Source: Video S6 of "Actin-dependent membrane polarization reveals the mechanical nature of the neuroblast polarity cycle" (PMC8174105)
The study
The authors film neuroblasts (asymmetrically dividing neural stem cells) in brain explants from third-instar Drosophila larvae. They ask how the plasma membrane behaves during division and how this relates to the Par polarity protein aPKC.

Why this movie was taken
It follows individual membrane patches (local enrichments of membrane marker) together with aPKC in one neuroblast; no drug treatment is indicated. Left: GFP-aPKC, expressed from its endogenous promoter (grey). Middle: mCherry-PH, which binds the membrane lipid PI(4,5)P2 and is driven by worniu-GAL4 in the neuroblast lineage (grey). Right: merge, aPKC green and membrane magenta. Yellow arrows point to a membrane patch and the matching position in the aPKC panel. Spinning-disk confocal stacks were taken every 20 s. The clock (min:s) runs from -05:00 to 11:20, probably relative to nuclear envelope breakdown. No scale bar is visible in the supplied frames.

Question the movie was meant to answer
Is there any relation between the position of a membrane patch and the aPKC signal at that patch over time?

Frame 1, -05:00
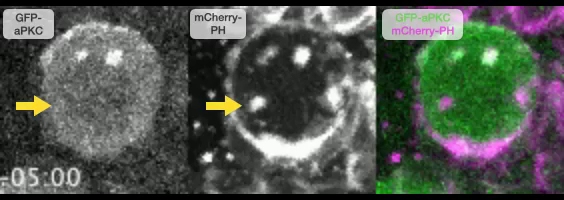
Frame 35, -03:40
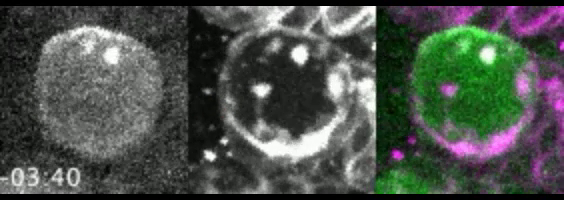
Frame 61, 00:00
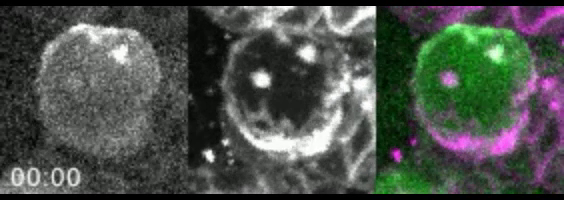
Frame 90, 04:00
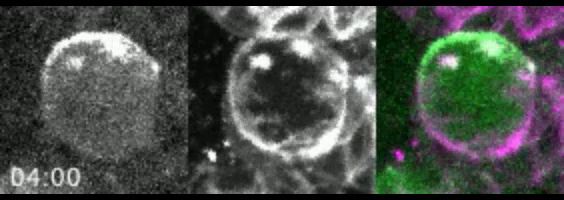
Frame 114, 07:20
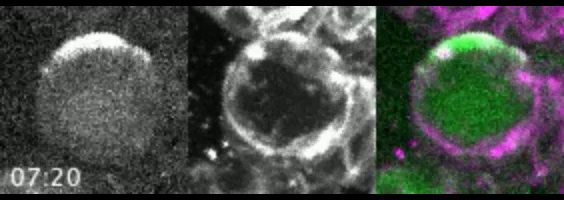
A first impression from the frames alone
Membrane patches become competent for aPKC at different times, and the arrowed patch switches on while still separate from the cap. Seen: two apical patches carry strong aPKC at -05:00, when the general cortex has only a thin line. The arrowed patch is PH-bright without aPKC for about five minutes, then gains a spot from about 00:40 and a clear one by 01:40 to 02:00, still surrounded by aPKC-poor surface. Inference: loading depends on something besides membrane density, such as latitude, cell-cycle time, or arrival of a partner such as Bazooka/Par-3 or Cdc42. Appearance as an isolated spot argues for local capture from the cytoplasm over lateral spread from the cap.

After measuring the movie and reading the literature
One membrane patch gains aPKC near the equator
In one dividing fly neural stem cell, the one membrane patch that could be followed from the lower to the upper half (1 of 1) carried almost no aPKC at first and gained it as a separate spot after about the equator, while two patches already near the top carried aPKC from the start; the source paper reports this from three cases.

Fly neuroblasts gather the polarity kinase aPKC at the apical pole in early mitosis. The question is why membrane patches do not all carry it at once. What follows rests on one cell and one followed crossing patch.

What could not be tested comes first. There is no bleaching, no imaging of Bazooka or Cdc42, and no second crossing patch at another time. Cause and mechanism are therefore untested.

The observation is real. At -05:00 two of two apical patches stand 79 and 87 grey levels above their surroundings, and the arrowed patch stands at -7, although its membrane signal (227) exceeds that of the dimmer apical patch (159). It stays near 10 until about -00:40, then reaches 48 at 01:00, 71 at 02:00 and 99 at 03:40, with a dip at 04:20. A fit places the start at -00:40, range -01:20 to 00:00. The spot is separate: at 01:20 the gap to the cap is +9 to +24 against about +70 at the patch.

So membrane amount alone does not explain loading. Height in the cell fits: the patch passes the middle at about -01:20 and loads from 0.47, and detections lower than 0.52 have medians no higher than 5. But height is not enough. Bright membrane at 0.43 to 0.48 on the right of this cell stays unloaded to 06:40, and front-face detections at 0.35 to 0.45, without the arrowed patch, have a late median of 11. In Video S7, a spot in the apical half has no aPKC at 13 of 13 time points before 00:00, though that cell is drug-treated and the spot may not be neuroblast membrane. Time may matter too, because the arrowed patch hardly moved during the early rise, yet the redone comparison is mixed.

Capture from cytoplasm is plausible: the spot is isolated, and Oon and Prehoda describe foci growing by fusion and from cytoplasm. The paper finds Bazooka mostly outside domains, which weakens a simple Bazooka account.

The source paper already reports the finding: basal domains 'did not recruit aPKC until they passed the equator' (n = 3), shown from this cell in Figure 3E. Figure 4F shows patches keeping aPKC without actin. Neither S5 nor S7 gave a clean repeat. What I add is a time course and a warning that being apical is not sufficient for every PH-bright structure. This is an ordinary, already reported result.

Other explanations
1. Time in mitosis at fixed position, alone or with position (about 25%). For: the arrowed patch moved only 0.47 to 0.43 while aPKC rose from 4 to 58; right-side detections at 0.35 to 0.45 went from median 23 before 00:00 to 40 and then 69. Against: that side includes the growing cap rim; front-face detections at the same height, without the arrowed patch, went 28, 5, 11, though the first two have only 2 detections each; two apical patches were loaded at -05:00. My first report pooled the arrowed patch into this comparison; that figure is withdrawn. 
2. Lateral spread from the cap (about 8%). For: +9 to +24 in the gap, and rim aPKC reaching down the left side. Against: at 01:20 the patch is about 3 to 7 times brighter than the gap. A dim bridge under cytoplasmic signal in a maximum projection is not excluded. 
3. Membrane amount alone (about 3%). Against: PH 159 with +87 aPKC and PH 227 with -7 at the same time. 
4. Artefact of bleed-through, focus or display (about 4%). Against: sustained for more than 10 time points with steady PH. Absolute intensities remain display values.

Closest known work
PMC8174105 (source, opened): same cell and same finding, n = 3. What is left as new is only a measured time course, the near-stall at 0.47 to 0.43, and the separation profile. 
PMC6524966 (Oon and Prehoda 2019, opened): aPKC foci appear mostly apically in prophase, grow by fusion and from cytoplasm, then flow to a cap; occasional basal foci dissipate or join the cap. Same local growth; no membrane marker. 
PMC8641948 (passages opened): aPKC begins moving apically about 1.3 min and actin 1.9 min before nuclear envelope breakdown; membrane patches not followed. 
PMC6555595 and PMC7211019: abstracts in search results only, not opened; Par islands in S2 cells and Par condensates in neuroblasts.

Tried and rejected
Cap-edge detection along the rim failed and was not used. A third, very small apical patch could not be tracked; the tracker jumped to the dim patch. The position-by-time comparison of a check included the arrowed patch and was redone without it, which weakened the time rival and also showed unloaded detections above the equator. Detections repeat the same few patches, so they are not independent. S5 spot tracking drifted at several time points (contrast below 1 SD at three) and PH was offset by several pixels. In S7 the apical spot track becomes unreliable after about 02:20, when it meets the cap and its PH falls. A dose curve of aPKC on PH is not possible because PH is clipped.

